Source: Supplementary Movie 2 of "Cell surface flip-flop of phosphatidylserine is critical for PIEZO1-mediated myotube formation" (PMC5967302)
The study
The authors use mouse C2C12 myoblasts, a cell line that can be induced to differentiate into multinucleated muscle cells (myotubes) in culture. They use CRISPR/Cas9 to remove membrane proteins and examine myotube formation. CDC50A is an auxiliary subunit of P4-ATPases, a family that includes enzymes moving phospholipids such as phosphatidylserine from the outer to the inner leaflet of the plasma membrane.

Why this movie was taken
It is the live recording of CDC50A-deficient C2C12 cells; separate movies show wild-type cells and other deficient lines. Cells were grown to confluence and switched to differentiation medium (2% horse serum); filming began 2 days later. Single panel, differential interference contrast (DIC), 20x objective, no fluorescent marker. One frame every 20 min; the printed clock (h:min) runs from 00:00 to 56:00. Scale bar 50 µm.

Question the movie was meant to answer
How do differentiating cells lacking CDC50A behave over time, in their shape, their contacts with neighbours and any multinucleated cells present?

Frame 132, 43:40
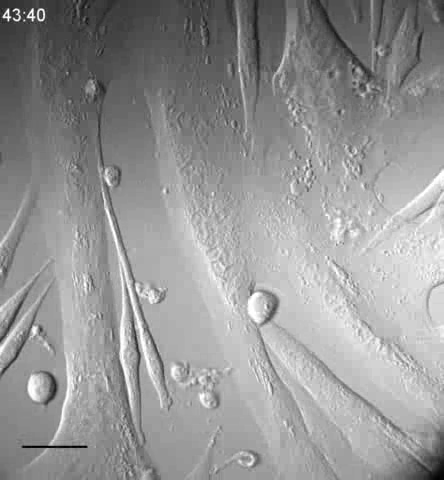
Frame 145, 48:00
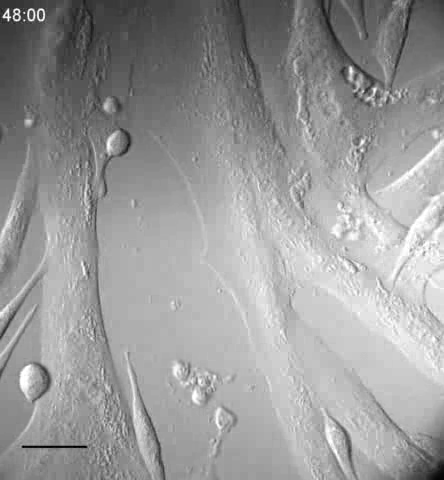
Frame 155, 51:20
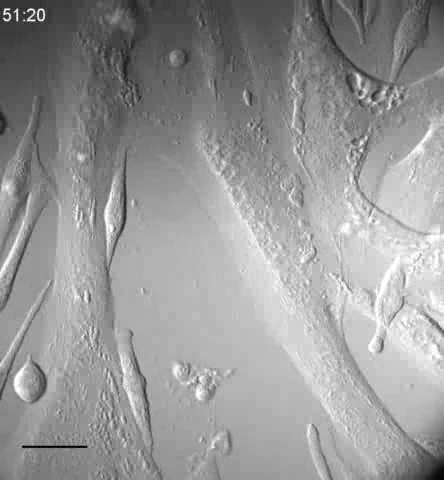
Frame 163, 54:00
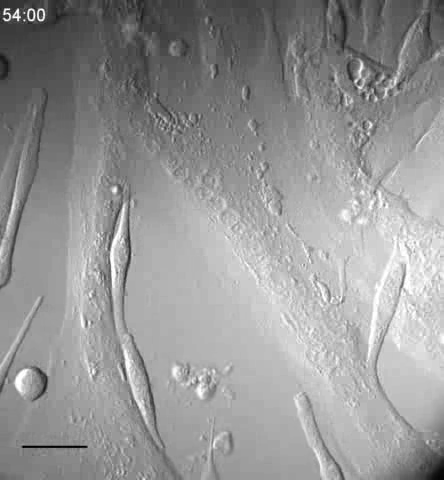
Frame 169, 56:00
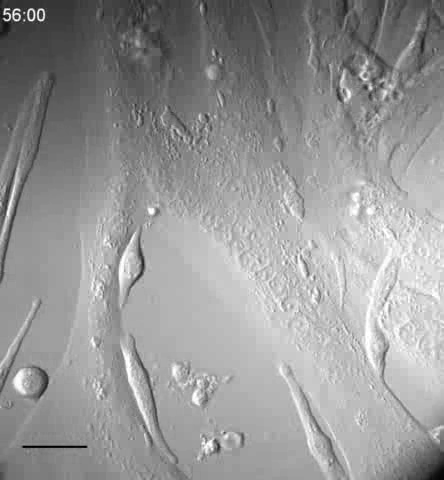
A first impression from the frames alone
A continuous wavy border appears to break into short isolated slivers inside one shared granular sheet. From about 44:40 to 51:20 the frames show a ragged, undulating cord running lengthwise between the curved trunk and the neighbouring broad cell. By 52:40 and through 56:00 it no longer reads as one line: short lens-shaped or sliver-like bodies lie scattered where it ran, with granular texture on both sides. The notes track loss of steep edges but not this fragmentation. Established knowledge: membranes of fusing cells can break down at several points and leave membrane remnants. Inference: this could be a long lateral contact dissolving at many sites at once, unlike the tip-to-flank mergers described earlier. A buckled margin of an overlapping cell that retracts, or organelle clumps left along an old edge, would look similar in DIC.

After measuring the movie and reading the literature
Granule clumps, mostly not a shattering cell border
In muscle cells lacking a lipid-flipping protein, a wavy line that seemed to shatter as two cells merged is a string of clumped granules whose main part slides away unbroken, losing one small piece at its tail, while the best-tracked 'fragments' come from a neighbouring ridge or from an older clump.

The decisive tests, mixing of cytoplasm and a membrane marker, cannot be run on this DIC movie. What can be tested is whether a continuous cord becomes the later slivers. For the most part it does not, at this one border.

Cord and slivers both exist. The cord does not start as a whole border. Granule clusters already lie in the sheet at frames 118-124; they form beads along the inside of the broad cell's margin at frames 127-134 and close up into a cord by 135-140. Its main segment then measures 28-37 pixels, about 25 micrometres, in 27 of 28 frames from 142 to 169. An artificial 4-pixel cut shortens it to 21 pixels, so a break there would have been seen. It leaves its place by sliding about 60 pixels upwards while dish debris stays still.

Part of the first reader's description holds. The lower tip of the cord separates at frames 153-157, with a thin stretched fibre beside it, and remains as a small isolated body. This is one piece, and it may be material left by a retracting edge.

The field of slivers is harder. At frame 161, 9 bodies lie left of the cord, and only 3 of them track back reliably; at frame 157 it is 3 of 7. None of the reliable ones came from the cord, but they represent just two objects: a lens that compacts from a granular strip on the curved trunk's own flank, and a clump already separate earlier. Two poor tracks end near the cord. The origin of most slivers is therefore unproven.

The trunk flank loses contrast from -25 at frame 146 to -11 at frame 156, having been equally weak at frame 136. A ridge rising and flattening is my inference from one such cycle. The authors' overlay shows the region as one sheet at 22.7 h, which agrees but proves no shared cytoplasm.

None of the 3 other movies shows a cord breaking up in sampled frames. Supplementary Fig. 1g, Figs 1, 2, 3, 7 and 8, the review file and the text passages read do not mention it. The nearest outside paper opened, PMC10405909, reports abnormal large syncytia in late-passage CDC50A-deficient cells, without this detail in the passages read. The clumps may be organelles or engulfed debris, which C2C12 cells can take up (PMC12897927).

Verdict: two neighbouring lines of granule clumps, one of which loses a small tail, were read as one border shattering. A late merger is not excluded, but nothing measured favours it.

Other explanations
(a) Lateral contact dissolving at many sites, about 8%. For: one cord-tail piece separates (1 event); flank relief is lost at f150-156 with beads left; most slivers are untraced. Against: main cord segment intact, the two traceable objects come from elsewhere, the cord is built from earlier granules, and the flank was equally weak at f136 before sharpening. Needed test, not possible: two-colour cytoplasm mixing. The authors' overlay colours this region as one sheet at 22.7 h, but an overlay is not proof of shared cytoplasm and covers an earlier time.
(b) Overlapping margin retracting, about 14%, and possibly part of the main account: a membrane line left of the beads at f131-134 fades by f138; the detached tail with a stretched fibre (f155-160) looks like a retracting edge leaving material behind.
(c) Clumps are engulfed or adherent dead-cell debris: open, compatible with the main account; C2C12 cells take up apoptotic cells (PMC12897927). Untested.
(d) Focus, compression or stage shift, about 3%: bodies persist through many frames with static debris.

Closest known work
Nearest opened: PMC5967302 (source): same cells, sheets from excess fusion; no granule cords or fragmenting borders in what was read. PMC10405909 (opened, passages): CDC50A-deficient C2C12 cells fuse poorly at low passage and form large abnormal syncytia at passage >20; same sheets, nothing on cords in the passages read. PMC12897927 (opened, passages): C2C12 cells take up apoptotic cells, and long exposure causes syncytia through PIEZO1 inhibition; bears on what the clumps might be. PMC5047678 (opened, passages): fly myoblast junction plaques up to 1 um dissolve before pores form; far smaller than this ~25-um segment, which persists. PMC8693863 (search summary only): myoblast-to-myotube fusion. Left as new: only a description of granule clumps lining up along one margin, n=1, contents unknown.

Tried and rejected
My first draft said the cord stays whole; a check showed a detached tail piece, so this is narrowed to the main segment. First kymograph threshold (12) saturated and could not judge gaps. Backward tracking is not relied on below NCC 0.6 in a check (6 of 9 sliver-field bodies at f161, 4 of 7 at f157), for the clump before ~f136, or for the cord before f135. Edge path after f154 jumps between columns, read as 'no clear edge'; values at f120-130 belong to an overlying spindle. No clump counts across movies, as cell density and debris differ.

